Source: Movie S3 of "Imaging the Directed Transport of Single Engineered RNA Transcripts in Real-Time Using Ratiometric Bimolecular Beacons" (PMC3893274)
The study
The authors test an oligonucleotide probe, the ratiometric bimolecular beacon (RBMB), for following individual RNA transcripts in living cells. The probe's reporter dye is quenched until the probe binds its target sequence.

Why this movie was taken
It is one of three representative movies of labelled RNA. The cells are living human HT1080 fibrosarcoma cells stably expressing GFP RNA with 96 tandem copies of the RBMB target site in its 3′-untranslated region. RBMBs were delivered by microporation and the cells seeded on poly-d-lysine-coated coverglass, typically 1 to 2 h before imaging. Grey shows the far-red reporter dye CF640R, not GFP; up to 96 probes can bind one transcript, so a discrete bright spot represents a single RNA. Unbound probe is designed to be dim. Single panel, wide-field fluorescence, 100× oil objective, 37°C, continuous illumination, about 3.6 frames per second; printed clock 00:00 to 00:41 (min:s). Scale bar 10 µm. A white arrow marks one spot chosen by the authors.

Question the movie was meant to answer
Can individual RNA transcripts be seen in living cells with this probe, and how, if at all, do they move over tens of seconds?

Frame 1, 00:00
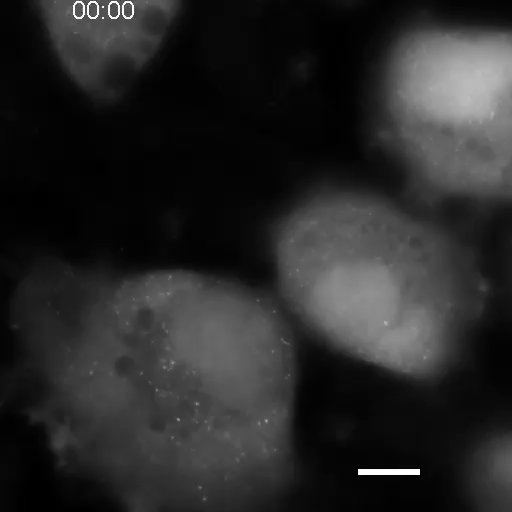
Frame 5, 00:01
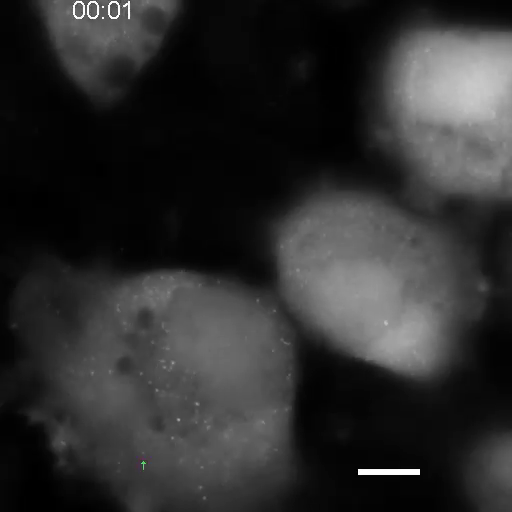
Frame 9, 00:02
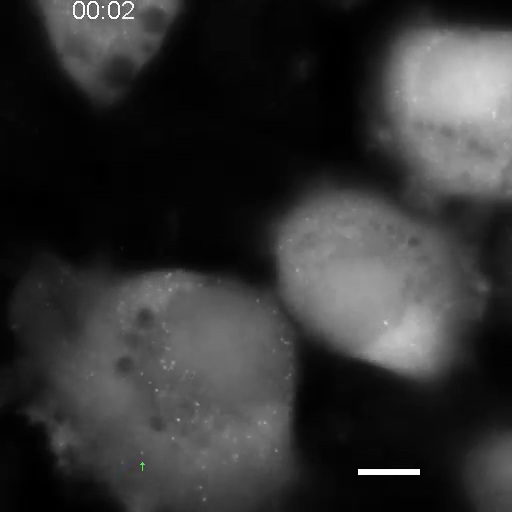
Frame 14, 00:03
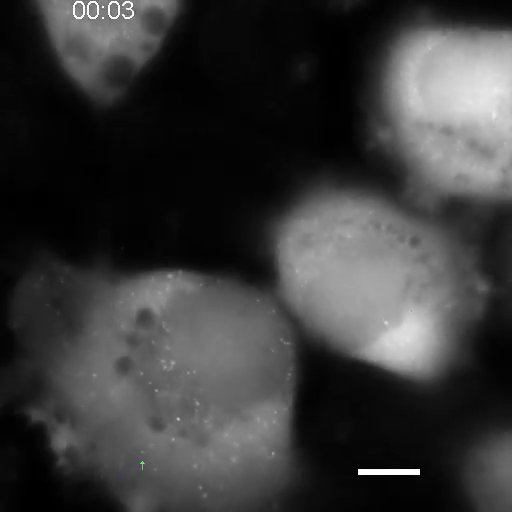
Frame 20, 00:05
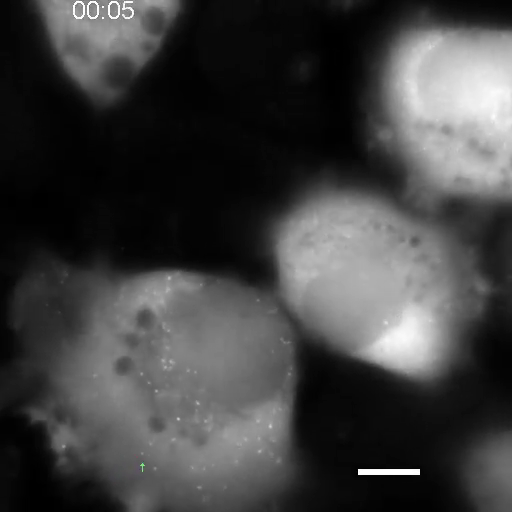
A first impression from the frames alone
Newly fluorescent cytoplasmic probe does not visibly equilibrate into the nucleus. Seen: cytoplasmic haze rises about 2.3-fold by 00:15 while nuclear signal rises only about 1.3-fold, and nuclear outlines then stay sharp to 00:41. Some nuclear rise must be out-of-focus cytoplasm, so the true nuclear gain may be smaller. Known: small oligonucleotide or dye fragments generally cross nuclear pores readily. Inference: the species that lights up is probably not a small free fragment. It could be intact probe, protein-bound or structure-bound probe, or probe exported as fast as it enters. The notes explain the brightening by light but do not use the persistent border to constrain what brightens. Conversely, the initially bright nuclear pool may already lack functional quenching (opened or nuclease-cut), leaving little to unmask.

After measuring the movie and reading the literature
New probe glow stays outside the nucleus
Under the lamp, cells loaded with a quenched RNA probe brighten about 1.5- to 2.6-fold in the cytoplasm but only 1.1- to 1.4-fold over the nucleus, and the border stays sharp for 40 seconds, which is about what intact probe designed to stay out of the nucleus should do.

No reference-dye image, photobleaching test, confocal stack or probe-free control exists for these cells, so what makes the probe light up, and in what state it is, stays untested.

What is seen is firm. The diffuse haze brightens during illumination, and in 12 of 12 nuclear regions in S1, S2 and S3 it brightens less over the nucleus than in the cytoplasm of the same cell. In S3 the cytoplasm gains about 2.5-fold and the nucleus about 1.3-fold in 15 s. The border is still there at the last frame in the four nuclei profiled.

In 7 of 10 usable regions the nucleus starts clearly brighter than the cytoplasm and ends darker. Three do not invert cleanly: S2 left starts level, S2 big stays brighter, and S2 bottom depends on the region. The difference in fold change cannot come from cell thickness, which cancels. There are thus two pools: one already fluorescent, rich in the nucleus, and one that was dark and is mainly cytoplasmic.

How fast does new light cross? A fit gives 0-0.005 per s in 9 of 10 regions. The tenth gave 0.022 until its cytoplasm region, which lay on a vacuole, was moved; the two cleaner replacements gave 0 and 0.0013. Crossing at 0.03 per s fits clearly worse; 0.005 is not excluded in two cells. Fast entry with faster export would look like blur. Empty vacuoles gain more than nuclei in five regions, but the nucleus gains twice the vacuole in the S1 low cell. Small late rises of the nuclear share in the middle cell also count against a perfect barrier.

The reader is right that a freely entering small fragment is unlikely, but not that the probe must be bound. It is about 65 nucleotides long and built with a nuclear-export element. Injected tRNA of similar size enters at about 0.005 per s, so intact probe would move little in 41 s. The reader's alternative, that nuclear probe was already unquenched, fits reviews naming the nucleus as the main site of nonspecific opening. One fixed nuclear spot bleaches while nearby haze rises, but many other static spots do not fade, so this control is weak.

The paper states the export design and draws it in Figure 1; neither text nor figures report the brightening. Chen 2010, which introduced the probe, could not be read. This is a repeatable, largely expected consequence of probe design: useful to probe users, modest as biology.

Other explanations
1. Small free fragment or dye lights up in the cytoplasm: about 5%. For: would also come from probe. Against: 0.03 per s or faster fits 2.8-7 times worse in 9 of 10 regions, about 3 times in the tenth after re-placing its region. That small fragments enter this fast is general knowledge, not tested here.

2. Protein- or structure-bound probe: about 15%. Same picture; nothing seen separates it from slow intact probe.

3. Fast entry balanced by faster export: about 10% as the main reason. It gives a constant low nuclear share that my fit cannot tell from blur. For: S1 low cell nucleus gains more than its vacuole.

4. Some quenched probe is also unmasked in the nucleus: likely as a minor part; degenerate with blur, untested.

5. Thickness or blur only: about 3%. Against: folds differ within the same cells, sharp discs. Confocal stacks, the reader's own test, do not exist.

6. Light-induced autofluorescence: about 2%. Against: probe-poor S1 cell gains 6, bright cell 88; S3 correlation not significant.

7. Display scaling or focus: rejected; compartments and a fixed spot change in opposite directions in the same frames. Gamma of the movies unknown.

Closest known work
Nearest opened: PMC7702005 (passages). Same: nonspecific beacon opening is mainly nuclear; siRNA-like beacons are exported to the cytoplasm, possibly after about 30 min in the nucleus. Differs: no lamp-driven unmasking. What is left as new is only the light-driven readout of where quenched probe sits, with a rough limit on its exchange.

PMC3753654 (passages): same probe and cells, same export claim; no compartment-specific rise in the passages read.

PMC5673673 (passages): nuclear false positives from protein binding or nucleases; same idea, no illumination effect.

PMC6393242 (passages): tRNA entry 0.30 and exit 0.32 per min; comparable size, other molecule, cells and microscope.

PMC4689521 (passages): siRNA model with slow nuclear entry by diffusion.

PMC3893274 (source, read). Not opened: Chen 2010, the original RBMB paper (id guessed, not available), so it may already show the compartments; PMC2571114 (abstract only; acceptor bleaching as a standard method). Searches for lamp-driven brightening of quenched beacons found nothing.

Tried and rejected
A common entry limit of 0.003 per s from 4 nuclei: withdrawn after the 12-region test. 'Inversion in all cells': narrowed to 7 of 10. 'Blur explains the nuclear rise': narrowed, 5 of 7 regions for, the 2 regions of the S1 low cell against. Static spots as a bleaching control: not clean (24 of 52 rise in S2). S2 bottom exception: found to be a badly placed region and re-measured after the fact. Rim-first inward advance of new light: not seen in 4 profiles. S4, S5, S6: not testable.

